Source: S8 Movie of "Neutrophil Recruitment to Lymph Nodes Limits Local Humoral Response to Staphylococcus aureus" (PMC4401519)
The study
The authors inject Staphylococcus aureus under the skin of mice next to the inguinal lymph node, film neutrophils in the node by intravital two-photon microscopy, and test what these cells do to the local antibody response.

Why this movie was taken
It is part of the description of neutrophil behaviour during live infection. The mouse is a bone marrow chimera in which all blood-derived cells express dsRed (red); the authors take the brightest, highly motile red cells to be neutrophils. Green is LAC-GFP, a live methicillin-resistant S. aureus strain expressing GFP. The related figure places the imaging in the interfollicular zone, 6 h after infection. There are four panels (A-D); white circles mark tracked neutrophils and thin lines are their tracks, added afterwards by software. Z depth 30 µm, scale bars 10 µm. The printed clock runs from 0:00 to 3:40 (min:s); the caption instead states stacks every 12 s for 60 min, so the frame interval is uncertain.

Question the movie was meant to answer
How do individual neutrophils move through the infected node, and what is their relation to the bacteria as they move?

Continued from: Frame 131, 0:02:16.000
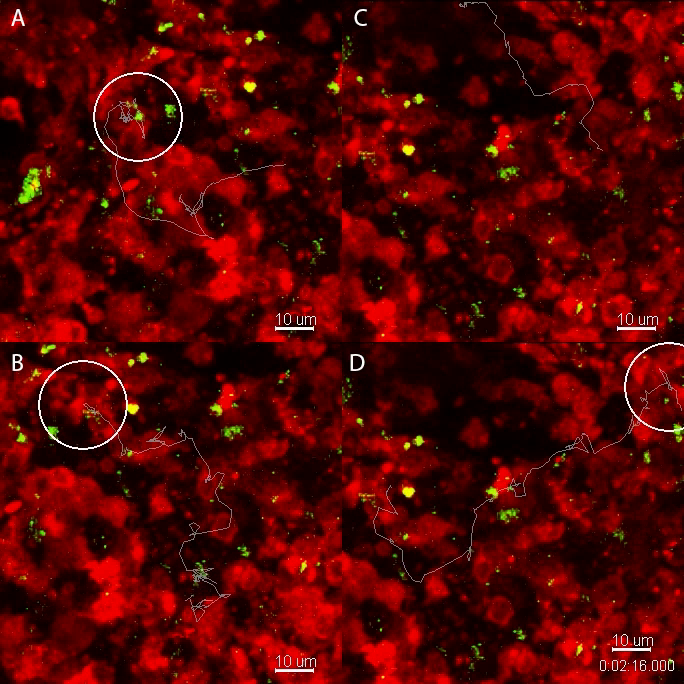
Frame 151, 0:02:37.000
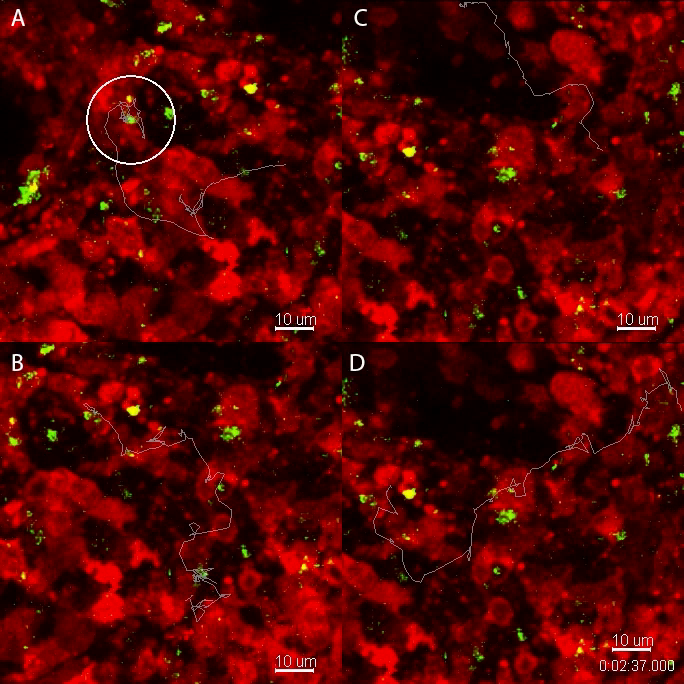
The A neutrophil stays in local search, with its bacteria, rather than committing to a new direction. It creeps about 5 µm out of its knot, snaps back along much the same path and then dwells. A small GFP spot goes out and back with it, supporting continued carriage. The second GFP spot does not make this excursion and remains about 5 µm away; it could be a fragment of the cargo, another loaded cell or a separate deposit. The stationary deposit nearby is still unapproached.

B and D drop out of the record early. B shifts only a few micrometres and is last seen within about 2 µm of its deposit, which stays in place, so it lingers at bacteria without visible removal. D's track moves about 6 µm toward a stationary clump at the field edge, without visible uptake. A bright, untracked dsRed-positive cell comes to lie against that clump for several stacks and then fades from view, leaving it where it was.

The bright cell abutting D's upper clump soon disappears from view and the clump later shrinks, while its lower neighbour stays bright. That contact looks brief; because the dsRed tissue also changes widely, a depth shift could explain the GFP loss as well as uptake.

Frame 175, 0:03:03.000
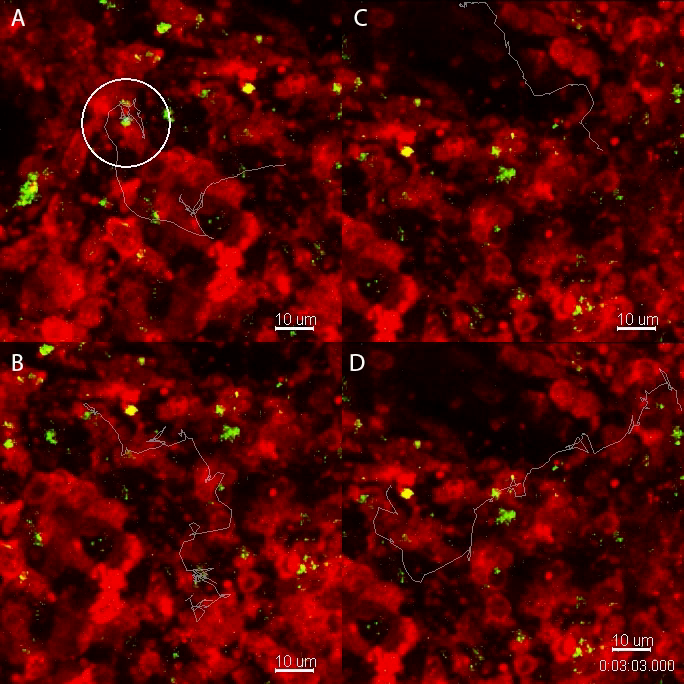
The A neutrophil keeps searching one small patch of tissue. It dwells, moves about 5–6 µm up its knot and pauses there, then returns late to within 1–2 µm of where it began. A GFP spot lies at its tracked position at both ends of this excursion. However, two GFP spots about 5 µm apart are present at the end, so the track may be switching between them. Continued carriage is therefore less certain here than during the long runs. The nearby stationary deposit remains unapproached, so any attraction to it is weak or blocked.

The upper clump on D's old route becomes compact again, while its lower neighbour stays GFP-rich, so its earlier shrinkage probably reflected depth rather than removal. Beside it, a large rounded dsRed-positive cell comes to contain a GFP–dsRed spot that shifts about 3 µm inside its outline late in the interval. A blood-derived phagocyte holding bacteria would explain this, although overlap in depth is not excluded.

Near A's old route, a bright dsRed-positive cell finally appears to curve around a roughly 10 µm dsRed-poor space containing GFP specks. It could be embracing a dsRed-negative cell holding bacteria, but this late view cannot distinguish that from overlapping neighbours.

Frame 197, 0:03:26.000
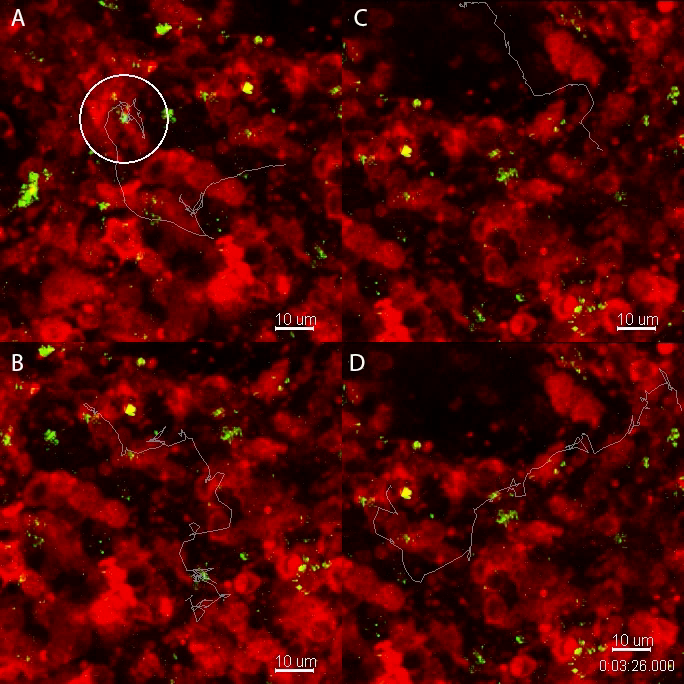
The A neutrophil is now effectively arrested: it shifts only 2–3 µm up its knot, settles back and finishes about 1 µm from its starting point. A small GFP spot remains at its tracked position, so it probably still holds bacteria, but so little movement cannot tell carriage from dwelling beside a deposit. The neighbouring stationary deposit is still unapproached, which suggests the neutrophil is not strongly drawn to bacteria once it has settled.

Nearby, the bright dsRed-positive cell loses its curved arm early and becomes compact, while GFP specks remain in the space beside it. The embrace I suggested therefore now looks more like a transient protrusion or overlap, with no visible uptake.

Late on, an elongated dsRed-positive cell appears along D's old route, over GFP specks that were already there. It may be another motile neutrophil meeting bacteria, or a cell coming into focus. D's two old clumps look looser and dimmer, which shifting depth could explain without killing.

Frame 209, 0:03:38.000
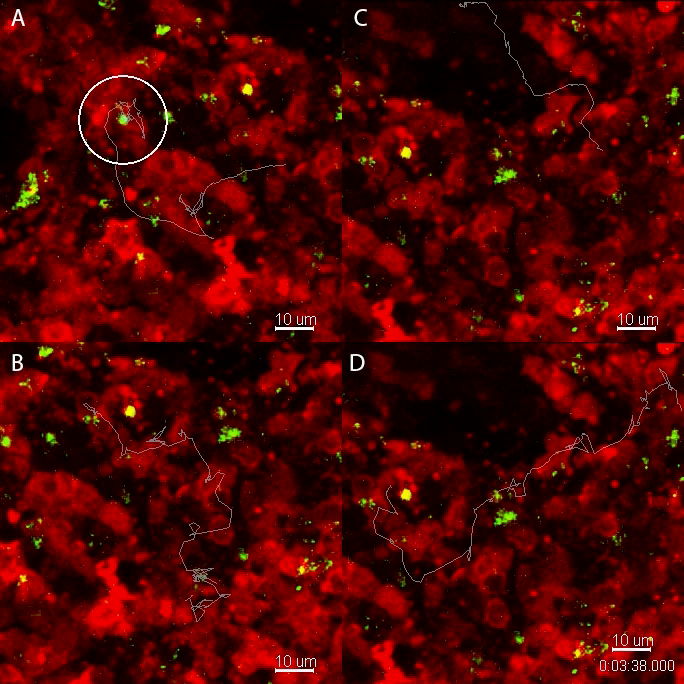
The A neutrophil stays arrested, its tracked position wavering by only about 1 µm. A GFP spot remains there and is more compact at the end, while the neighbouring deposit is still unapproached. The bacteria therefore persist with the cell, but arrest hides whether they are inside it, attached or merely adjacent.

The elongated dsRed-positive cell on D's old route also stays put, broadening over GFP specks that do not move with it. A dwelling cell, perhaps touching or holding bacteria, now fits better than my suggestion of a motile neutrophil. D's lower old clump brightens and becomes denser again, so its late dimming was probably a depth effect rather than killing.

Near A's old route, the bright dsRed-positive cell narrows into a neck beside a dark, roughly 5 µm space, and its body becomes dimmer at the centre. It is probably reshaping around a neighbour without migrating, though depth drift may contribute; no bacterial uptake is visible.

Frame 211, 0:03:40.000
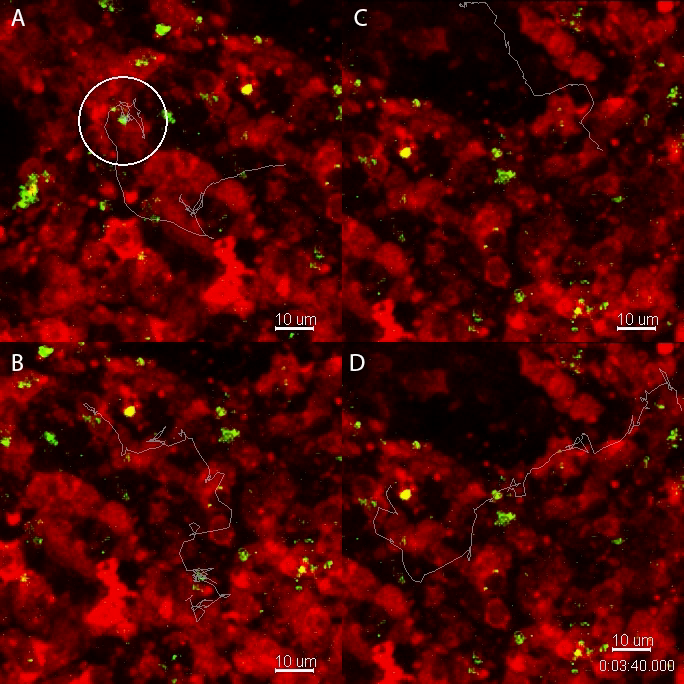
The A neutrophil ends the movie arrested, its tracked position shifting by less than 1 µm. A GFP spot remains there and a smaller GFP–dsRed spot lies about 3 µm away, while the neighbouring deposit is still unapproached. With so little movement, this last view cannot show whether the cell still holds its bacteria; the evidence for carriage remains its earlier long runs.

The dwelling cell on D's old route keeps its place, and its GFP specks look fainter and more mixed with dsRed. D's upper clump is more compact and its lower one smaller, but cells across the tissue change together, so depth probably explains this better than uptake or killing.

Taken together, these neutrophils alternate runs and arrests. Bacteria clearly travelled along A's track, and along B's for a time, though neither pickup was seen and A's carrier had no sharp dsRed outline. C and D, the brighter cells, showed no convincing cargo, and D left the clumps it reached. Four cells cannot establish attraction, and GFP alone cannot report killing.

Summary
Bacteria draining into the lymph node lodge as scattered deposits, and recruited neutrophils crawl among them, alternating runs with arrests.

- A moved with a GFP-positive *S. aureus* clump from the first interval (0:00–0:10). It hauled this clump through reversals and long runs until about 2:04, then searched one small patch and arrested by 3:26–3:40.
- B shuttled near scattered bacteria until about 0:58. A small GFP–dsRed spot, already travelling by 0:42, reached its tracked position by 1:07; the two then ran together until about 1:28, after which carriage was not supported. B was last seen lingering at a deposit.
- C migrated without visible cargo and left the field by 1:32.
- D reached two clumps at 0:50, dwelled there, abandoned them by 1:07, and continued without convincing uptake. Its identity is uncertain at two leaps before 0:42 and after 1:53.

B's and D's records ended by 2:37. Most deposits, including the largest clump, shared only a slow drift of about 4–5 µm over the movie, so cargo displacement came from cells. Phagocytosis probably explains the carriage. Changes in GFP brightness mostly fit shifting depth and report neither killing nor growth. The movie holds 106 stacks, each shown twice; at the stated 12 s they would span about 21 min, not the clock's 3:40.

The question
Partly answered. The neutrophils' movement is clear: individual, intermittent paths with runs, turns and tight local searching (0:00–2:16), then A's arrest (3:26–3:40). Their relation to bacteria varied. A shows sustained carriage (0:10–2:04, especially 1:22–1:53) and B shorter carriage (about 1:07–1:28). D made contact and left (0:50–1:07), and C moved without visible bacteria.

The movie does not show how A or B acquired bacteria, or whether bacteria attract neutrophils: approaches were few, and pauses also occurred away from deposits. Nor does it prove that the cargo was inside the cells or was killed. A's track follows the GFP clump itself and its carrier has no sharp dsRed outline, so calling it a neutrophil rests on the authors' tracking. Four selected tracks, dsRed that is not neutrophil-specific, 30 µm of depth and an uncertain frame interval limit conclusions about frequency and speed.

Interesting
1. Loaded or visiting neutrophils leave bacteria behind. A passed within 2–3 µm of a loose deposit (before 1:43), and D left two clumps (1:07). Cargo might reduce further uptake in A, or the clumps might be shielded, already inside cells, or at another depth. Confidence: moderate for the behaviour, low for the cause. Test: thin-section 3D imaging with a neutrophil-specific reporter, comparing opsonised and unopsonised bacteria.

2. GFP specks lie in rounded dsRed-poor spaces (0:00, beside A's route). Radioresistant resident macrophages lacking dsRed may hold these bacteria; empty gaps are an alternative. Confidence: low. Test: label CD169 and F4/80 with a membrane dye, and deplete macrophages.

3. A's cargo converged with another GFP–dsRed spot before A settled (2:04), and two spots stayed a few micrometres apart afterwards (2:16–3:03). Two loaded neutrophils may have met and signalled arrest, perhaps as an early cluster, or one cell may carry two portions. Confidence: low. Test: track all neutrophils in differently labelled mixed populations, and block LTB4 or CXCR2 signalling.

